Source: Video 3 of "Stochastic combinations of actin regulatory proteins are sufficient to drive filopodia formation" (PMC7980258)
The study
The authors image fluorescently tagged actin regulators in filopodia of living Drosophila embryos, and in a cell-free system of filopodia-like actin bundles made with frog egg extract, to ask how these proteins relate to the way filopodia form, grow and shrink.

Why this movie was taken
It is part of the basic description in unperturbed embryos, which covers three tissues and two proteins. This one shows tracheal cells extending in a late stage 14 embryo (enaGFP, btl-Gal4;UAS-cd8mCherry). Cyan is Enabled (Ena), an actin barbed-end polymerase, tagged with GFP at its own gene locus, so it is not restricted to the tracheal cells. Magenta is the membrane marker CD8-mCherry, driven in tracheal cells to distinguish their filopodia from surrounding tissue. Single panel; each frame is a maximum-intensity projection of a laser scanning confocal z-stack. Frames are 15 s apart, 60 frames in the file; no clock is printed. Scale bar 10 µm.

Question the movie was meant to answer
How do filopodia of tracheal cells change over time, and is Ena present at their tips, where, when and how strongly?

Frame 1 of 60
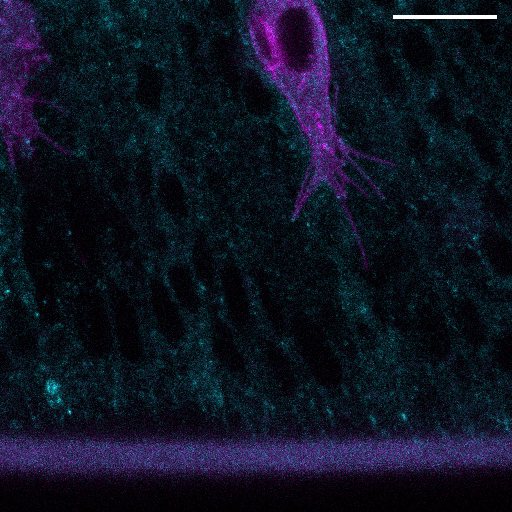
A tracheal cell at the end of an outgrowing branch is exploring the tissue ahead with filopodia, thin protrusions each built around a bundle of actin filaments whose fast-growing barbed ends face the tip. In this system, FGF (Branchless) from target tissues is known to attract tracheal tip cells and stimulate such protrusions. A filopodium lengthens when actin assembly at the tip outpaces rearward flow and disassembly, and shrinks when the balance reverses. Ena can speed barbed-end elongation and hold off capping proteins, so the movie asks whether its presence at tips accompanies growth.

The cell is already polarised: its body, with a dark oval that is probably the nucleus excluding CD8-mCherry, narrows to a leading end from which at least six filopodia fan out, the longest nearly 9 µm. A second tracheal cell at the field's edge also bears filopodia, so both are actively protrusive. Ena is diffuse in the tracheal cell and throughout the neighbouring tissue, which expresses it too. Ena spots sit at the tips of two shorter filopodia, one on each flank, while the longest, between them, has no enrichment. Tip Ena is therefore uneven, though weak spots could belong to neighbours overlapping in the projection. Growth or retraction cannot yet be judged.

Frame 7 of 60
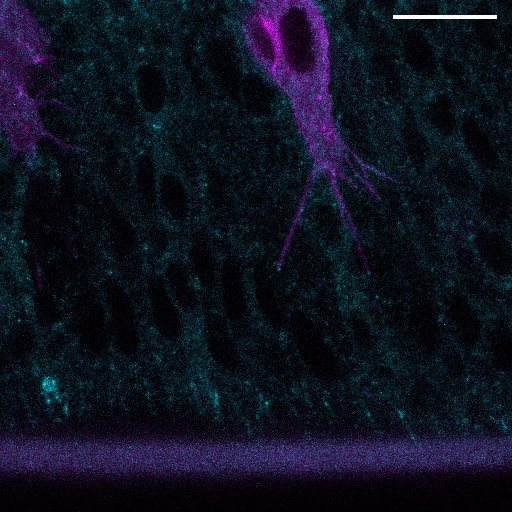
The tracheal cell is extending one filopodium much faster than the rest, and it is one whose tip already carried an Ena spot. From about 5 µm it reaches nearly 10 µm in 90 s, roughly 3 µm/min and without a visible pause, and the Ena spot rides at its tip throughout. This fits Ena helping keep barbed ends elongating at the tip, though it shows association only; Ena could also simply collect where barbed ends are active.

Its long neighbour behaves differently: it shortens by nearly 2 µm with no tip Ena, then regrows to about its starting length in the last 45 s, when a weaker Ena spot appears at its tip. That second case points the same way. On the other flank, filopodia shorten, lengthen and change angle, and Ena spots come and go at their tips. Each filopodium thus seems to run its own assembly balance. The cell front itself has not advanced, so this is exploration rather than branch elongation.

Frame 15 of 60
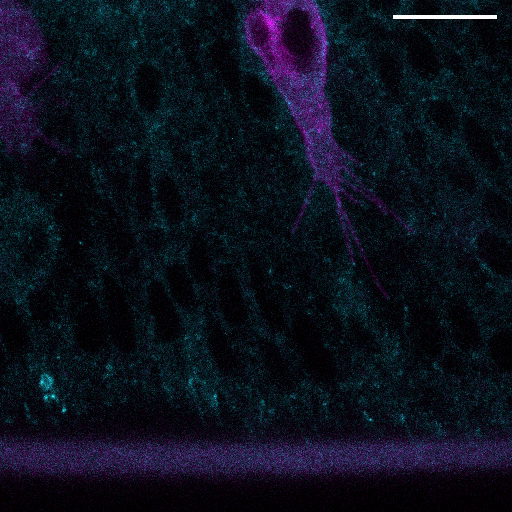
The tracheal cell has reversed its fastest-growing filopodium. It stays near 9.5 µm at first, then shortens steadily by about 3.5 µm in a minute, as fast as it had grown, and ends near 6 µm. Its tip Ena spot weakens before shortening and is no longer distinct once it is under way. That order fits a loss of barbed-end elongation that lets rearward flow and disassembly win, though a spot this faint could also be lost in tissue Ena or leave the imaged depth.

Meanwhile the cell builds elsewhere. The long central filopodium grows from about 8 to 12 µm in 90 s, with faint tip Ena that is no longer distinct while the last 2 µm are added. A companion beside it lengthens from about 5 to 7.5 µm with an Ena spot at its tip in most frames, and a flank filopodium doubles to over 8 µm with intermittent tip Ena. So fast growth can outlast visible enrichment. The cell front has advanced about 1 µm, perhaps the first sign of branch elongation.

Beside the second cell, a large unlabelled, Ena-rich cell, possibly a migrating hemocyte, moves into the dark gap that its filopodia probe.

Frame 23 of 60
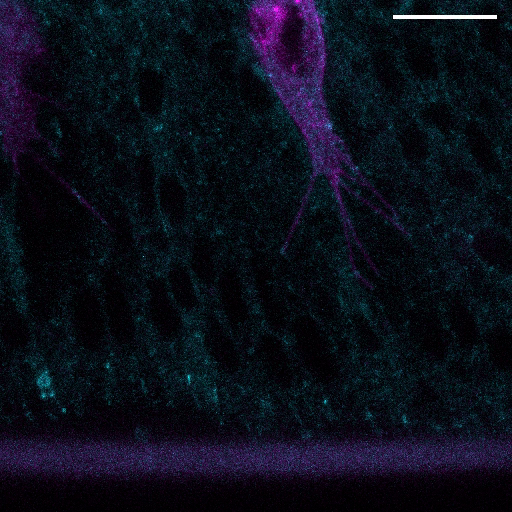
The tracheal cell has restarted the filopodium that had collapsed. It idles near 6 µm for about 75 s, then grows to about 8 µm in the last 45 s, close to its earlier 3 µm/min, with a distinct Ena spot back at its tip in the last two frames. Loss around retraction and return with growth strengthens the association here, but Ena could still be following active barbed ends rather than driving them.

Beside it, the long central filopodium loses over 3 µm in 75 s, fastest at first and without tip Ena, then regains about 1 µm, while its companion grows about 3 µm and overtakes it, with an Ena spot at its tip for most of the interval. Its end now bends, perhaps deflected by neighbouring tissue.

The second tracheal cell adds another supporting case: as the Ena-rich cell withdraws from the gap, it extends a filopodium to about 10 µm, partly at 5-7 µm/min. An Ena spot rides at its tip during the fast phase and is lost in the last frame; against the dark gap it is unlikely to be tissue overlap. The first cell's front slips back most of its earlier 1 µm gain, so that was not sustained branch elongation.

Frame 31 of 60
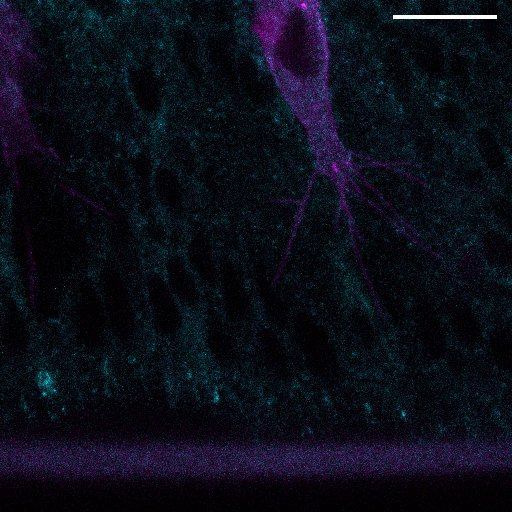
The tracheal cell has moved into a phase of net extension, lengthening several filopodia at once while adding new ones. The restarted filopodium grows from about 8 to nearly 12 µm in 2 min, passing its earlier peak. Its tip Ena is clear at first but later faint or indistinct although growth continues, which weakens a strict match between visible Ena and elongation. Ena may be needed in small amounts, or another elongator such as the formin Dia, which also drives filopodia in flies (PMC3992947), may sustain growth.

Late on, a side branch about 2.5 µm long emerges from this shaft roughly 3 µm from its base, close to where the membrane had just swollen. It could reflect new actin assembly there, or filaments splaying from the bundle.

The bent central filopodium reaches about 13 µm while its older neighbour shortens steadily to under 6 µm, and a new short filopodium appears beside their base. On the flank, one filopodium gains about 3 µm and two others fan sideways, widening the area sampled. The second cell also shows another long filopodium. The first cell's front regains about 1 µm, so protrusion still far outpaces branch elongation.

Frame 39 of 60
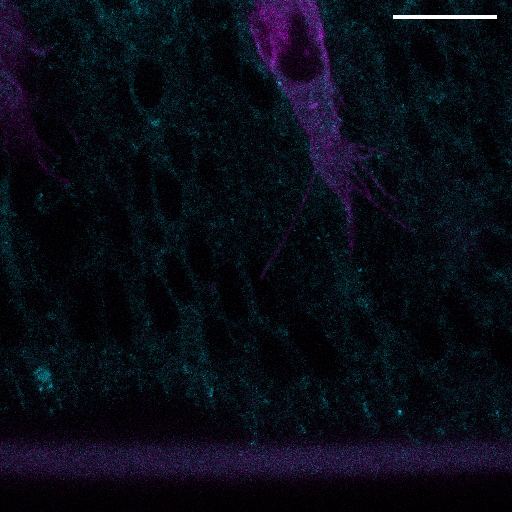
The tracheal cell has switched from net extension to retraction of most filopodia while its front moves forward. The front broadens and advances about 1 µm, tapering into the base of the central filopodium. This adds to the gain of the previous interval and suggests that branch elongation may be starting. Probably cytoplasm and cortical actin are flowing into that base, so part of the shortening is the body catching up.

Tip loss is real too: the central filopodium slips back slightly, then loses about 5 µm in 45 s without tip Ena in most frames, leaving a thicker, blunter end. Just before, an Ena spot sits beside its shaft, near the tip of the shortened neighbour. Probably the same spot then travels outward and ends off the filopodium in the tissue ahead, so it may not mark barbed ends in this bundle. On the flank, filopodia shorten by roughly half.

The restarted filopodium reaches nearly 13 µm, then slips to about 11.5 µm, mostly without clear tip Ena, and its side branch vanishes within 45 s, so reaching and holding great length does not need visible enrichment. In the second cell, one long filopodium retracts to about 4.5 µm and the other disappears, through retraction or by leaving the imaged depth.

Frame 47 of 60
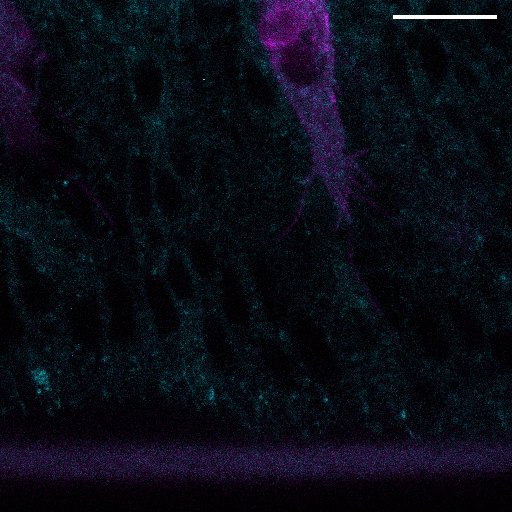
The tracheal cell now concentrates its outgrowth along one axis: its front advances another 2-3 µm as a narrowing taper into the base of the central filopodium, as expected if cytoplasm and cortical actin are moving into that protrusion, while the broader body gains only about 0.5 µm. The blunt central filopodium regrows from about 7 to 13 µm in 2 min, roughly 3 µm/min with brief faster steps. A distinct Ena spot lies at its tip as growth starts and fades within about 30 s while growth continues. A brighter spot farther out had been drifting through the tissue before the tip met it and then passed it, so that one is probably overlap or a contact rather than Ena recruited by this tip. The link between Ena and growth is supported here only at the start.

The other filopodia are losing ground. The restarted one drops from about 11.5 to 6.5 µm, mostly within a minute and without clear tip Ena, then holds; most flank filopodia shorten.

The second cell's short filopodium regrows about 6 µm in roughly 75 s, with only intermittent faint tip Ena that is lost before its peak. The large Ena-rich cell, possibly a hemocyte, moves back into the gap beside it.

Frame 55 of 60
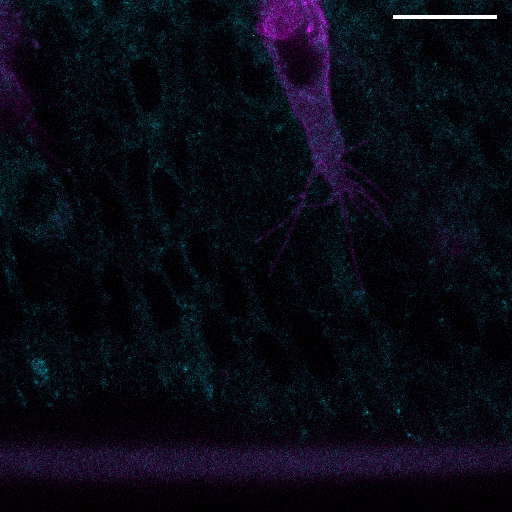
The tracheal cell has abandoned its single-axis push and is exploring broadly again. Its tapered front blunts, its narrow part withdrawing about 2 µm and the broader front almost 1 µm, so the taper in my last note did not become lasting branch elongation. The central filopodium first adds about 1 µm, then loses nearly 4 µm, mostly within 45 s, and then holds. Actin support in the shared tapered base may have weakened.

Meanwhile the restarted filopodium regrows from about 7 to over 10 µm. The first 2 µm come fast, within 30 s, without clear tip Ena; a distinct Ena spot appears at its tip only later, during slower growth. A side branch leaves its shaft and lengthens from under 2 to about 5 µm, with Ena at its tip in some frames. A separate process from the cell front then swings across and reaches the shaft near the branch point, perhaps making contact. Flank filopodia lengthen by roughly 1-2 µm.

The second cell's filopodium holds, then shortens about 6 µm in 90 s, fastest near 8 µm/min, as that cell's body tapers into its base. The Ena-rich cell presses up beside it at this time, so contact might help trigger retraction. A faint Ena spot near the tip late on may belong to that cell.

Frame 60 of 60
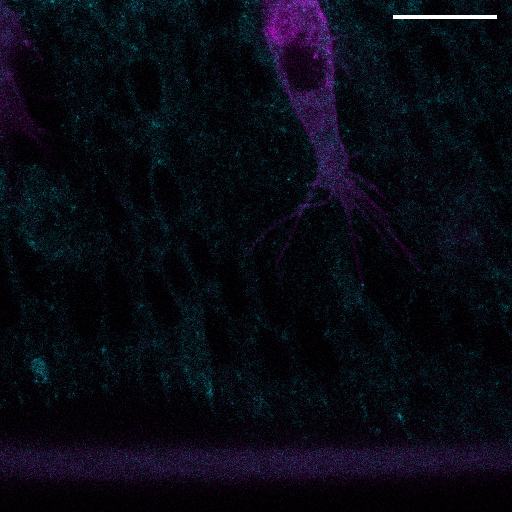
The tracheal cell ends the movie still redistributing its outgrowth among filopodia. One flank filopodium takes over, growing by nearly 5 µm to about 10-11 µm in 75 s (nearly 4 µm/min), with a tip Ena spot early on but none as clear through most of its growth. Meanwhile the central filopodium's tip stays nearly still, yet Ena spots recur there and one is distinct in the last frame. If they belong to the filopodium rather than the Ena-rich tissue beside it, Ena can be present while assembly and rearward flow are roughly balanced.

The restarted filopodium loses about 1 µm while its side branch gains about 1.5 µm. That branch now lines up with the process from the cell front, and membrane and Ena signals are strong where they meet. Since the branch was there before the process arrived, the two have probably met at the shaft, and tension along them could have straightened the line; a simple overlap in depth remains possible. A small lateral filopodium also shrinks late. The broad front regains about 0.6 µm, and the second cell's long filopodium is reduced to short stubs.

Overall, visible tip Ena was common during growth and pauses and uncommon during retraction, but it was neither constant nor a reliable predictor; faint enrichment may have gone undetected.

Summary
A tracheal tip cell samples the tissue ahead with filopodia, which grow when tip actin assembly outpaces rearward flow and disassembly, and shrink when it does not. Each filopodium largely ran its own course. In the first 1.5 min one grew from about 5 to 10 µm with Ena at its tip; by 3.5 min it had collapsed to about 6 µm. It restarted by 5.5 min with Ena back and reached nearly 13 µm by about 9 min, after several filopodia had extended together. By 9.5 min most were shortening as the cell front moved forward. At 11.5 min the front had tapered into the base of the regrowing central filopodium, but by 13.5 min the taper had withdrawn. The cell ended at 14.75 min with a broad fan again, its broader front roughly 2.5 µm beyond its start after several setbacks. The second cell's filopodia also grew and shrank, the last retraction coinciding with an Ena-rich cell, possibly a hemocyte, arriving beside it. The movie therefore shows vigorous exploration with slow, halting branch advance.

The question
Partly answered. Tracheal filopodia are highly dynamic: they grow at about 3-6 µm/min, pause, retract and restart. Ena appears at some tips as faint, intermittent spots. It accompanied growth in frames 1-7, in the companion filopodium around frames 15-20, in the second cell in frames 20-22, around frame 23, and as the central filopodium restarted at frame 40. It was usually missing during retraction: among the followed tips, a spot stood out from tissue Ena in about two-fifths of growing or pausing tip-frames but only one-seventh of shrinking ones. Yet much fast growth continued without visible tip Ena (restarted filopodium, frames 27-32 and 47-49), and Ena sat at a nearly stationary tip in frames 55-60. Visible Ena is thus weakly associated with growth, not a reliable predictor. Its strength cannot be judged well, because neighbouring tissue also expresses Ena, projection allows overlap, and signals dim steadily, probably by bleaching.

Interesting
1. The leading edge of the probable nucleus and the broad cell front move together: both slip back near frame 20, then advance, ending about 2 and 2.5 µm ahead while the surrounding tissue shifts slightly the other way. The cell body may be creeping forward as a unit beneath the faster filopodia. Fairly sure of the movement, unsure of its cause. Test: a nuclear marker, longer imaging, and perturbing myosin or nucleus-microtubule links.

2. The front tapers into the central filopodium's base and then retreats (frames 39-55). A filopodium might become a route for body advance only if it anchors firmly. Fairly sure of the shape change; the anchoring idea is speculative. Test: image an actin reporter with adhesion markers, and sever the filopodium by laser during tapering.

3. A side branch grows from the restarted filopodium's shaft from frame 50, and a process from the cell front then reaches the shaft nearby, where membrane and Ena signals are strong (frames 54-60). Two filopodia of one cell may touch and adhere. Sure of the order, unsure of contact, since they could overlap in depth. Test: full z-stacks with an adhesion marker, and laser cutting of one arm to see whether the other recoils.

